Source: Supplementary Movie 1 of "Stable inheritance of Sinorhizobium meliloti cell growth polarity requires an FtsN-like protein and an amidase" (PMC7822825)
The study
S. meliloti is a rod-shaped bacterium that elongates from one cell pole. The authors use fluorescent fusions, mutants, time-lapse and single-molecule tracking to ask how the growth zone is positioned, focusing on RgsS, an FtsN-like cell division protein.

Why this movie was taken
It is representative raw data for the single-molecule tracking, from live cells of strain Rm2011 mVenus-rgsS, in which the mVenus fusion replaces normal rgsS (the reference strain, otherwise wild type). Cells came from exponential-phase TY cultures. Single greyscale panel; bright signal is mVenus-RgsS fluorescence, excited by a 514 nm laser that also bleaches the fluorophores, through a 100x objective onto an EMCCD camera. There is no cell outline channel, printed clock or scale bar. The paper states 3000 frames at 20 ms intervals; this file has 499 frames, so whether it is shortened or subsampled, and its real time per frame, are unsure.

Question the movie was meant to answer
How does the mVenus-RgsS signal change during laser illumination, and can individual molecules be detected and followed?

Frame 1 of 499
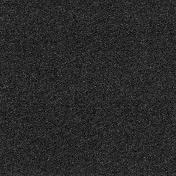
Sinorhizobium meliloti builds new wall at one pole instead of along its sides; as in other Rhizobiales, that zone lies at the new pole left by the last division and later gives way to growth at the septum. RgsS is an FtsN-like protein, so it is probably anchored in the inner membrane with a periplasmic part that contacts peptidoglycan. In E. coli, FtsN helps activate septal wall synthesis and its SPOR domain binds glycan strands stripped of their peptides. RgsS may similarly be held where wall is being remodelled, while unbound copies diffuse through the membrane.

Here mVenus-RgsS replaces the normal protein, so nearly every RgsS molecule should carry the tag. The laser should first excite the whole pool, then bleach it until the remaining molecules are sparse enough to follow one by one. Their motion can then separate held from diffusing molecules.

At this moment the cells reveal nothing of that: even brightened, the field is grain without a convincing rod, polar focus or single spot. Because growing cells should contain RgsS, the likeliest reading is that mVenus is not yet being excited, with camera noise setting the texture. This frame is therefore a dark baseline, not evidence that RgsS is absent or already bleached.

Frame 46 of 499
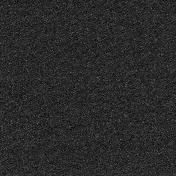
The RgsS pool stays invisible: no cell body, polar or septal focus, or lasting spot rises above the grain, and overall brightness neither climbs nor falls. Bleaching of a fluorescent pool should leave a signature, a bright start in every cell that decays as molecules go dark one after another. Its absence means that no loss of mVenus-RgsS can be seen here, and supports the earlier reading that the fluorophores are probably not yet being excited. A pool too dim to beat the camera noise, or one bleached before the recording, would look the same and cannot be excluded.

The faint patches that appear do not keep a position or follow a path from one moment to the next, so they cannot be treated as single RgsS molecules, held or diffusing. The cells are presumably still growing, with RgsS at work unseen.

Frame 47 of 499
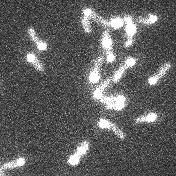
The laser now excites mVenus, and the RgsS pool that was there all along appears in every cell between one frame and the next. Synthesis or recruitment could not fill all cells at once, so this confirms the dark baseline and rules out a pool bleached beforehand or too dim to detect.

RgsS is already localized: most separate rods carry one intense focus at one pole, with a weaker signal along the body and at the opposite pole. The focus probably marks RgsS held at the growth zone, and the body signal copies diffusing in the membrane, with some autofluorescence possible. In two rods of the cluster, body signal extends on both sides of the main focus. RgsS may sit at a septum there, since mVenus-RgsS forms septal as well as polar foci in other work (PMC7327166); two short cells touching pole to pole would look the same. Two upper-left rods have their bright poles close together but do not lie end to end, so calling them recent sisters is only a guess. The long diagonal signal has a second patch partway along it, at a septum or at the end of one of two cells.

The foci are saturated, so enrichment cannot be measured, and molecules are too crowded to follow singly.

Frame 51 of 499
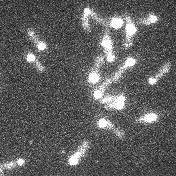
The mVenus-RgsS pool has begun to bleach: the signal along the rod bodies loses about a quarter of its strength over these few frames, while the polar foci stay in place and remain bright. All cells fade together with the laser on, so the fluorophores are going dark; the cells are very unlikely to be degrading RgsS or moving it to the pole this fast. The foci probably dim as well, since several shrink at their edges, as in the isolated rod whose focus is now a small round spot. Their saturated cores hide the loss, so slower bleaching at the pole cannot be claimed.

The loss uncovers RgsS organization. The second patch in the long diagonal signal spreads out and fades, and a dim gap now lies just beyond it. The patch therefore probably sat at the dimmer pole of one of two cells lying end to end, which leaves little support for RgsS gathering at a future septum; mobile copies briefly clustered at that pole would look like this. Fixed polar foci fit RgsS held at the growth zone. Molecules remain too crowded to follow singly.

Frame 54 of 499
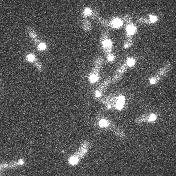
Bleaching continues through the whole mVenus-RgsS pool, and it now clearly reaches the polar molecules. The focus at the lower end of the long diagonal signal contracts to a small spot, and the elongated patch in the rod below and to the right of the cluster rounds up at its pole, leaving a faint body. A saturated spot shrinks when its flanks dim, so this strengthens the earlier inference that pole-held RgsS bleaches too. The foci stay in place, as expected for RgsS held at a growth zone, though so few frames cannot reveal slow exchange.

Along the bodies, the thinning signal breaks into grains that rearrange between frames. Diffusing RgsS would probably look like this, but photon noise could too, so no molecule can yet be followed.

The long diagonal signal shows a dim gap midway in the intermediate frames and is nearly twice a typical rod's length, so it may be two cells end to end.

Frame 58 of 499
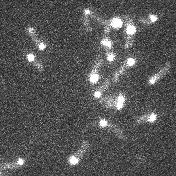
The mVenus-RgsS pool keeps bleaching, and poles now differ in how much visible signal they have left. The focus in the uppermost cell shrinks step by step to a small spot, while the large foci of its neighbours in the cluster barely change. Those poles probably began with more RgsS, so saturation still hides their loss; more stable binding is not needed to explain it. In the isolated rod at the far right, the focus loses its round core and grades into the body signal. Bleaching of pole-held copies over a remaining mobile pool would do this, although some release from the pole is possible.

Elsewhere foci hold their places. The dim gap in the long diagonal signal recurs, and is clear again now, which modestly strengthens the two-cell reading. Body signal still rearranges from frame to frame, and one rod's body brightens for a single frame, perhaps through mobile or blinking molecules, but no single RgsS molecule can be followed yet.

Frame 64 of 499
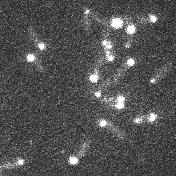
As the mVenus-RgsS pool keeps bleaching, the copies still glowing begin to show movement. In the rod below the far-right cell, signal appears at the pole opposite the main focus, spreads out, then gathers into a distinct patch. Bleaching cannot add signal, so mobile RgsS probably met there, although fluorophores returning from a dark state could contribute. Conversely, the far-pole patch of the upper-left cell fades, while its main focus stays.

The far-right cell's focus shrinks to a small spot and its body dims too, so bleaching explains the loss better than release into the body. Below one large focus in the cluster, a weak spot recurs at one place, perhaps a few RgsS copies confined at the far end of that rod.

The gap in the long diagonal signal fills in single frames, but it stays at one place when the frames are taken together, with two slightly offset rod ends beside it. The signal is therefore most likely two cells end to end, each with RgsS at its outer pole, so one membrane-bound pool is unlikely to serve both foci. Single molecules still cannot be followed securely.

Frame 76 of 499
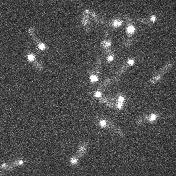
The visible mVenus-RgsS pool is now low enough for some poles to lose their foci. In the uppermost cell the small polar spot lasts several frames, then gives way to diffuse body signal. The far-right cell's focus first brightens again, splits into two patches, then leaves only a faint streak. Because body signal persists in both, the last pole-held copies may have bleached or left for the mobile pool; these frames cannot separate the two. The brief rebrightening suggests mobile copies arriving or blinking.

Most other foci stay in place while shrinking; the largest in the cluster is now grainy, so the laser clearly bleaches even RgsS-rich poles.

Mobile RgsS probably also explains the bridge between two cluster patches, which vanishes, returns and vanishes again, and the rod below the far-right cell, whose far-pole patch fades, reappears as a broad band and fades. The weak spot I called possibly confined also blurs out, weakening that idea. No single molecule can be followed securely yet.

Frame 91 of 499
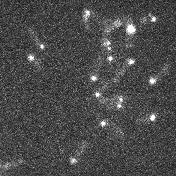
Poles that seemed to have lost RgsS can show it again, so pole-localized signal is not simply a shrinking store of bleached molecules. The far-right cell flickers at one pole, then a small spot forms there and brightens over the last few frames. The uppermost cell also rebuilds a polar focus from diffuse signal, which becomes grainy again by the end. My earlier note treated these losses as too final: the likeliest reading is that the growth pole still captures mobile RgsS, though pole-held mVenus recovering from a dark state could look the same.

Elsewhere the reverse occurs. One cluster focus spreads into an arc of weak signal, and the bottom-left cell's spots give way to a faint streak, consistent with bleaching, release or both. The lowest central cell's focus dips for a single frame and partly recovers, a flicker on top of a slower decline.

Bleaching has also resolved one elongated patch into two spots, each at the end of its own rod: two cells lie side by side with their bright poles next to each other. Remaining foci are approaching the sparseness needed for tracking, but most are still too bright to show stepwise loss.

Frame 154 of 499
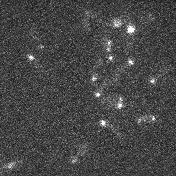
Mobile RgsS can now be watched arriving at a pole. In the far-right cell the polar focus goes dark, a patch lights the opposite half, and over the next four frames, 138 to 142, signal passes down the rod and ends as a compact bright spot at the original pole, where it then stays. This is what capture of a diffusing molecule by a fixed polar site would look like, although a second copy glows at the pole in one intermediate frame, so it may not be a single molecule throughout.

Bleaching has slowed to a gradual decline, and other sites rise and fall around what looks like a few glowing molecules. The lower end of the long diagonal signal goes dark and returns in place without a visible arrival, so blinking by pole-held mVenus remains possible there. Neighbouring poles change independently, so laser or focus drift is unlikely.

The cluster focus that had spread into an arc soon re-formed, so that was a fluctuation rather than a lasting loss. RgsS-rich sites stay lit throughout, whereas one of the adjacent upper-left poles dims to a trace, probably by bleaching.

The rod below the far-right cell again shows both poles.

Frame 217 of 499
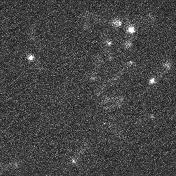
The visible RgsS pool is now nearing the level where each bright pole may hold only one or a few glowing molecules, and several foci begin to flip between a lit and a dark level. Faint body haze probably combines fast-diffusing RgsS, blurred within each exposure, with autofluorescence. In the far-right cell the polar spot vanishes from one frame to the next as a patch appears partway along the body; the patch drifts back toward the pole over two frames and disappears, and the polar focus returns soon after. Release and recapture of one RgsS molecule would look like this, though blinking of one copy and movement of another cannot be excluded.

The two outer ends of the long diagonal signal brighten at different times, as separate poles of two cells should. The upper-left focus vanishes and returns in place, and the uppermost cell's polar focus lasts several frames before fading. Such repeats fit capture at a fixed site or blinking.

In the cell just below the cluster, the polar focus, steady at first, drops near frame 180, flashes back more than once and ends as a trace. The oval haze below the diagonal signal is the pair of rods lying side by side. The richest cluster focus, midway along its rod, still glows strongly.

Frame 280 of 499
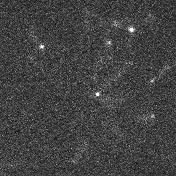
The visible RgsS pool is now so sparse that several sites jump between lit and dark within one or two frames, while every site stays where it was. A pole that lights again in the same place suggests a stable binding site visited by mobile RgsS, though blinking mVenus could do this too. The two adjacent upper-left poles show it best: the first is bright alone, the second lights up, both glow, then only the second remains. I had put that second pole's earlier dimming down to bleaching, which now looks too final. The richest cluster focus blurs, then regains a compact spot more than once.

In the long cluster rod, compact spots alternate between a mid-rod site and one end. A third spot appears between them at frame 233, stays fixed until frame 246 apart from a one-frame gap, then goes dark in one step, from about four times the residual level. A single RgsS molecule held at one place would look like this; the one-frame gap is probably a blink, and the final loss could be bleaching, a longer dark state or release. A pole below the side-by-side rods keeps a weaker, fluctuating spot over a longer stretch. Single molecules are therefore probably visible now.

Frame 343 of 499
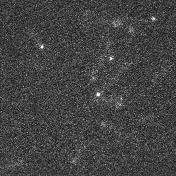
The surviving RgsS pool is now probably only a few glowing molecules per cell, so even the richest cluster focus thins out: it flares, falls by about two thirds within three frames near frame 295, then only flickers at the lower level. Bleaching of several copies most simply explains this, though its earlier recoveries warn against calling it final.

Other sites keep switching independently. The uppermost cell shows it most clearly: its pole is dark, lights near frame 314, holds a steady level for about 18 frames and goes dark in a single frame. The steps here are similar in size to those at other poles, as one mVenus switching on and off should look; binding followed by release or bleaching, or blinking of a held copy, would produce them.

The adjacent upper-left poles light singly, then together, then the one lit at the start remains. The two outer ends of the long diagonal signal light at different times, but they belong to two cells, so this is not RgsS exchanged between poles. The far-right focus brightens, holds, and disappears while a faint body streak persists. The mid-rod focus of the long cluster rod also stays steady for over 20 frames before its first gap.

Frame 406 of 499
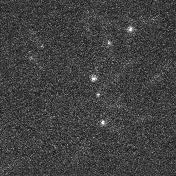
The mVenus-RgsS pool is now only sparse emitters at fixed sites, and it still declines slowly: averaged over many frames, compact spots drop from about nine per frame to about eight, while the body haze barely changes. The richest cluster focus, only a haze at first, brightens, dims, fades and then shines again. A neighbouring site stays lit, goes dark and returns at the same place. Such returns fit stable sites that rebind RgsS, or held mVenus leaving and re-entering a dark state; permanent bleaching alone cannot produce them. Single YFP molecules on a surface blink without any binding or release (PMC4571581), so a return in place does not by itself prove exchange.

Near frame 395 most cluster poles are dark together, yet the cell below lights both ends and one upper-left pole glows, so a field-wide loss of excitation or focus is unlikely. The adjacent upper-left poles appear together, singly or not at all, showing no strict alternation. Several sites jump between dark and one common lit level, so many of these spots are probably single molecules, but the broader one in the cluster may contain several, and no path joins spots between sites here.

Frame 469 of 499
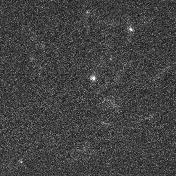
One RgsS copy now appears to leave its site. In the bent cluster rod with the richest focus, the mid-rod spot loosens after frame 446 and signal moves stepwise toward the lower end over about six frames, fading near that end. This continuous path looks like a single molecule released into the membrane and diffusing away, although a faint trace at the original site means a second copy may be present.

Elsewhere the few glowing copies keep being seen at the same sites, with longer dark spells, as expected if fixed growth-zone sites rebind RgsS from a nearly bleached pool; held mVenus blinking would look alike. The broader cluster spot falls to a trace, brightens, stays dark for several frames, then shines in place. The upper-left adjacent poles build from one lit to both, hold for many frames, then fade to haze.

The lowest central cell lights a compact focus for about a dozen frames, then keeps only body haze, and the bottom-left cell briefly regains a small spot. Few compact spots remain near frames 448 and 459, and their average number falls to between six and seven per frame, so slow bleaching continues.

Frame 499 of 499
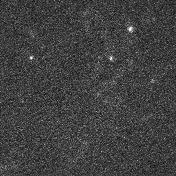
The last glowing RgsS copies still appear at the same sites, so RgsS localization outlasts nearly all of its visible pool. The broader cluster spot holds until frame 488, then goes dark from one frame to the next and stays dark, as release, bleaching or a dark state would look. The richest cluster focus fades to haze after a bright start but shines in place at the end, so rebinding of mobile RgsS or mVenus blinking remains possible. The adjacent upper-left poles light one at a time, then together, until one remains.

In the cell below the cluster the pole stays mostly dark while a patch appears repeatedly along the body, shifting between frames and at times reaching the far end. This is mobile RgsS that no site is holding at the time, blurred during exposure. Three compact spots stand out at the end, and the average count still creeps down.

Overall, illumination thinned a crowded, localized pool to sparse spots that switch in single steps, many of them probably single molecules. A few can be followed along a rod toward or away from a site. Their repeated positions fit capture at growth-zone sites, but blinking cannot be separated from rebinding, so real binding times remain unproven here.

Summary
S. meliloti elongates from one pole, and RgsS, an FtsN-like protein that spans the inner membrane and carries a periplasmic SPOR domain (PMC7327166), is probably held where wall is being built. The cells showed no signal through frame 46, most simply because mVenus was not yet excited. At frame 47 the existing mVenus-RgsS pool appeared in all cells at once, mostly as one strong polar focus with weaker body signal; in two longer rods the main focus lay midway. The body signal halved in about ten frames, and by frame 91 most foci had shrunk to small spots. From about frame 154, sparse spots lit and darkened at fixed sites, increasingly in single steps, over faint body haze. In a few rods signal moved toward or away from such a site. Three compact spots stood out at frame 499. This fits growth zones that keep capturing mobile RgsS, although mVenus blinking explains many in-place returns equally well. Neither growth nor division was visible, so calling these sites growth zones rests on other work. The movie spans about 10 s if frames are 20 ms apart, or about 60 s if every sixth of the 3000 frames was kept; the true interval is unsure.

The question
The movie largely answers it. The signal change is clear: the dark baseline (frame 1) gives way to saturated foci at frame 47, which fall steeply (frames 54 and 91) and become sparse, intermittent spots (frames 280 and 499). Shared fading under illumination identifies bleaching as the main cause, but saturation prevents measuring its early rate in the foci. Individual molecules are probably detected: the uppermost pole lights near frame 314, holds one level for about 18 frames and goes dark in one frame, and steps of similar size occur at poles of other cells. Some can be followed: signal crosses the far-right rod to its pole at frames 138 to 142, and leaves a mid-rod site toward the cell end at frames 447 to 452. Most spots simply switch in place, so their on-times mix binding, bleaching and blinking.

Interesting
First, dark sites light again in place: the adjacent upper-left poles brighten and fade separately between frames 280 and 499. Fixed sites may rebind RgsS, or held mVenus may blink, as single YFP molecules do on a surface (PMC4571581). I am confident of the return, not its cause. Fixed cells would measure blinking; polar photobleaching in live cells would measure exchange.

Second, the focus that stays bright longest, still lit at frame 499, lies midway along a bent rod about a quarter longer than most. It may be RgsS at a septum, or the touching poles of two short cells. The mid-rod position is clear; the choice between readings is a guess. A membrane stain with a fluorescent D-amino acid, or an FtsZ marker, would separate them.

Third, in the far-right cell a patch travels along the rod and becomes a steady polar spot at frames 138 to 142. This may be a diffusing RgsS molecule being captured, or a moving copy passing just as a held one lights up. My confidence in capture is moderate. Tracking many such arrivals, compared with an RgsS mutant lacking its peptidoglycan-binding domain, would test whether wall binding does the catching.

